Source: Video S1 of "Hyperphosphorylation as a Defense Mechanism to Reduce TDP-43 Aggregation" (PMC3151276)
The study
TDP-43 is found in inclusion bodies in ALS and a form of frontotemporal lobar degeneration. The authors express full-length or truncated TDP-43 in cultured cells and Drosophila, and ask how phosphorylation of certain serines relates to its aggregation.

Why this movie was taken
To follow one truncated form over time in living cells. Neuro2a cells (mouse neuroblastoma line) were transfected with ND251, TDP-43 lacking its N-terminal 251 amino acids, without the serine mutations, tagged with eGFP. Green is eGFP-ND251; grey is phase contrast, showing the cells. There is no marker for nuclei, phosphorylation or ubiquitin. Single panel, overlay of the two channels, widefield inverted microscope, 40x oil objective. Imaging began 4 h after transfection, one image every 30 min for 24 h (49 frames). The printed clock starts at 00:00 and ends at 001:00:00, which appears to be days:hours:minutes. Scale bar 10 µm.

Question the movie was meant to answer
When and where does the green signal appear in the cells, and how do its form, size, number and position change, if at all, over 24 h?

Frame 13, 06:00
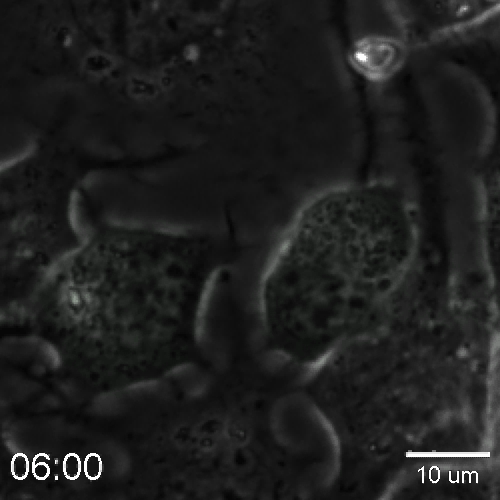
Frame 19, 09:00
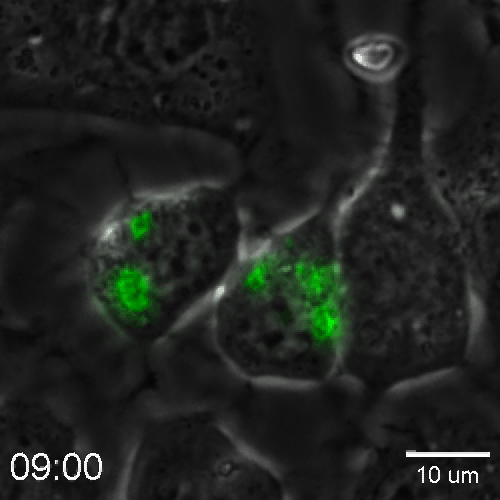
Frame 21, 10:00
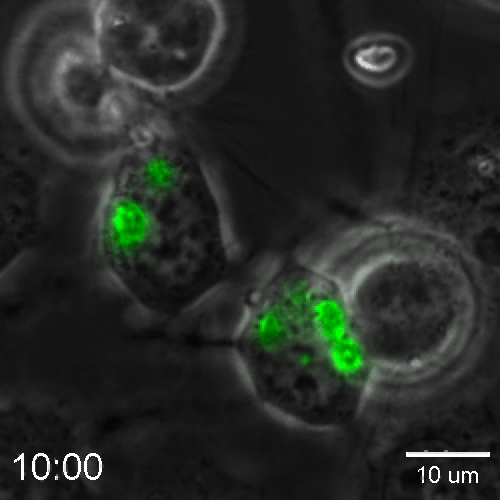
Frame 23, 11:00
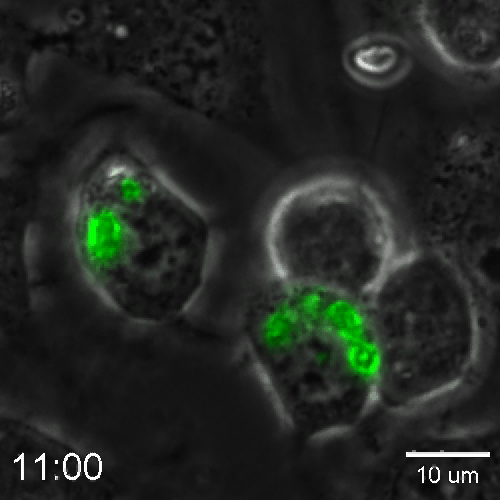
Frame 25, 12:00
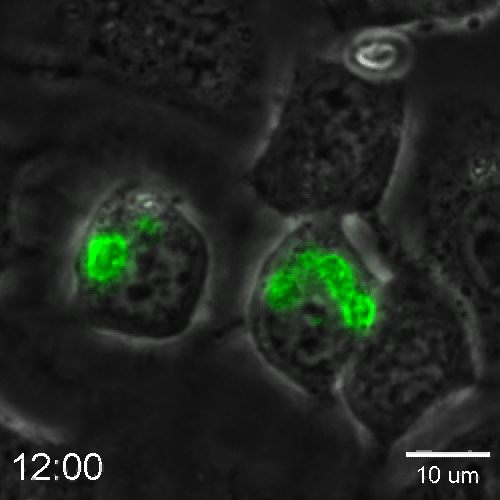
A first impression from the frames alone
The same fragment seems to fill different compartments in different cells, and the choice is visible before inclusions form. Seen: in the first pair, the earliest reticular signal (frames 13-14, clearest in the right cell) lies mostly in the granular, vesicle-rich part of the cell, and the region with dark nucleolus-like bodies is weaker. In the late pair, the earliest signal (frames 35-39) fills the spaces between nucleolus-like bodies while the vesicle-rich cytoplasm beside them stays nearly dark. Inclusions then form where each early pool lay. Established knowledge: the fragment lacks the nuclear localization signal, and C-terminal fragments aggregate mostly in cytoplasm, with a nuclear minority. Inference: the compartment is set at or before first detectable expression, per lineage, and not by later movement of inclusions. The late pair lights up 6 h or more after its probable division, so trapping of visible protein by the reforming nuclear envelope is not a sufficient explanation. Cell-cycle stage, import or export capacity, or a small early seed could decide.

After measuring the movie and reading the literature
Nuclear clumps in one cell pair, cytoplasmic in another
In this movie a TDP-43 fragment clumps beside the nucleus in two cells and apparently inside the nucleus in two later cells, but in none of the four does the faint green seen before clumping already favour the later place, as far as the file can show.

Whether any body here lies inside a nucleus cannot be tested: there is no nuclear marker or z-stack. The main claim, that the compartment is visible before inclusions form, was tested in four cells and came out against it in all four, within the limits of a coarse file.

The contrast between pairs is real. In two early cells, foci from frame 14 grow into inclusions in the granular area beside the nucleus. In two later cells, green appears between dark nucleolus-like bodies and condenses against them. Matched for phase brightness, nuclear-looking and other regions read 8.3 and 1.8 in the lower-right cell (frame 36) and 12.4 and 2.7 in the upper cell (frame 39).

Before that, no preference is visible. In frame 13 the first pair reads 2.70 vs 2.73 and 2.76 vs 2.80. The region looked weaker because the file drops green from dark pixels. The lower-right late cell carries a faint whole-cell tint for about three hours before its patches, absent in control directions, with no nuclear excess in frames 32-34; in frame 32 the other region is even greener. The upper late cell is likewise balanced in six frames from 31 to 37, while the same test picks up its patches in 38-40.

These readings are at or below one storage step, so a moderate gradient could be hidden, and some regions are approximate. A reticular stage that already looks nuclear does precede the compact bodies. The left early cell shows little preference even in frame 14 (5.6 vs 6.0).

The simplest account is a fragment present throughout the cell that condenses wherever aggregation begins. That mechanism is inferred, not measured. The two-compartment pattern is known: nuclear aggregates were found in 5-11% of aggregate-positive NSC-34 cells for related fragments, with z-sections. The source paper's own Fig 3D shows Neuro2a cells with foci over the nuclear stain near cells with cytoplasmic inclusions, and Fig 7 shows nuclear foci at 24 h. Its text describes this video only as cytoplasmic puncta. What the movie adds is a live sequence in four cells; one live Neuro2A study saw no large nuclear inclusions with a related fragment.

Cells within each pair agree, and the late two are probable sisters from a division near 10:30-11:00. One pair of each kind cannot show inheritance. Many sister pairs with a nuclear marker and z-stacks would be needed.

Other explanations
1. Compartment set at or before first detectable expression, per lineage (first reader; about 10%). For: pairs agree; a reticular nuclear stage precedes compact bodies. Against: no early preference in 0 of 4 cells. Not excluded below one storage step.
2. A shared sister property biases where aggregation begins, without an early visible bias (about 13%). For: concordance. Against: 1 pair of each kind; no marker. Untested.
3. Late signal lies above or below the nucleus, or widefield blur misleads (about 12%). For: no z information. Against: patches follow nucleolus-like outlines in 2 of 2 cells over many frames.
4. Glow from the bright right cell: under 3% for patches; the far upper cell shows the same, and control directions at equal distance are near 0. Haze does matter within about 50 px.
5. Storage artefact: explains the 'weak' region in frame 13, not the patches.
6. Visible protein trapped by the reforming nuclear envelope: unlikely, since patches come 6-8 h after the probable division. Invisible seeds untested.

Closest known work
Nearest: PMC3013128 (opened). EGFP-tagged TDP-43 C-terminal fragments in NSC-34 cells: aggregates nuclear in 4.9-10.8% and cytoplasmic in 89-95% of aggregate-positive cells, nuclear position checked by deconvolved z-sections. Same: one fragment, two compartments in different cells. Differs: fixed cells. Left as new here: only the live sequence in 4 cells, without a nuclear marker.
PMC4725827 (opened): Neuro2A; no large distinguishable GFP-TDP25 inclusions in the nucleus; unlike the late pair here, different fragment boundary.
PMC8776997 (opened): plasmid expression only after mitosis, 2-5 h after segregation in HeLa and U2OS; similar to the late pair's tint about 3 h after division; nothing on aggregates.
PMC5466347 (opened by keyword only): time-lapse of cytoplasmic TDP-43 aggregates; no nuclear-aggregate passage found.
PMC9171420, PMC10023653: abstract openings only.

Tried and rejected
- First reader's weak nuclear signal in frames 13-14: gone in frame 13 after brightness matching; in frame 14 it is discrete foci.
- Early nuclear preference in the upper late cell (missing from my first draft): tested in six frames, none found, and the same test finds the later patches.
- Neighbour glow and global tint drift: distance-matched control and an unlabelled cell at 0-0.1.
- A fine nuclear/cytoplasmic ratio from the earliest frames: impossible, steps of about 3 levels.
- Following the late bodies to the end: they leave the field or touch its edge.
- True intranuclear position: cannot be tested without a marker or z-stack.

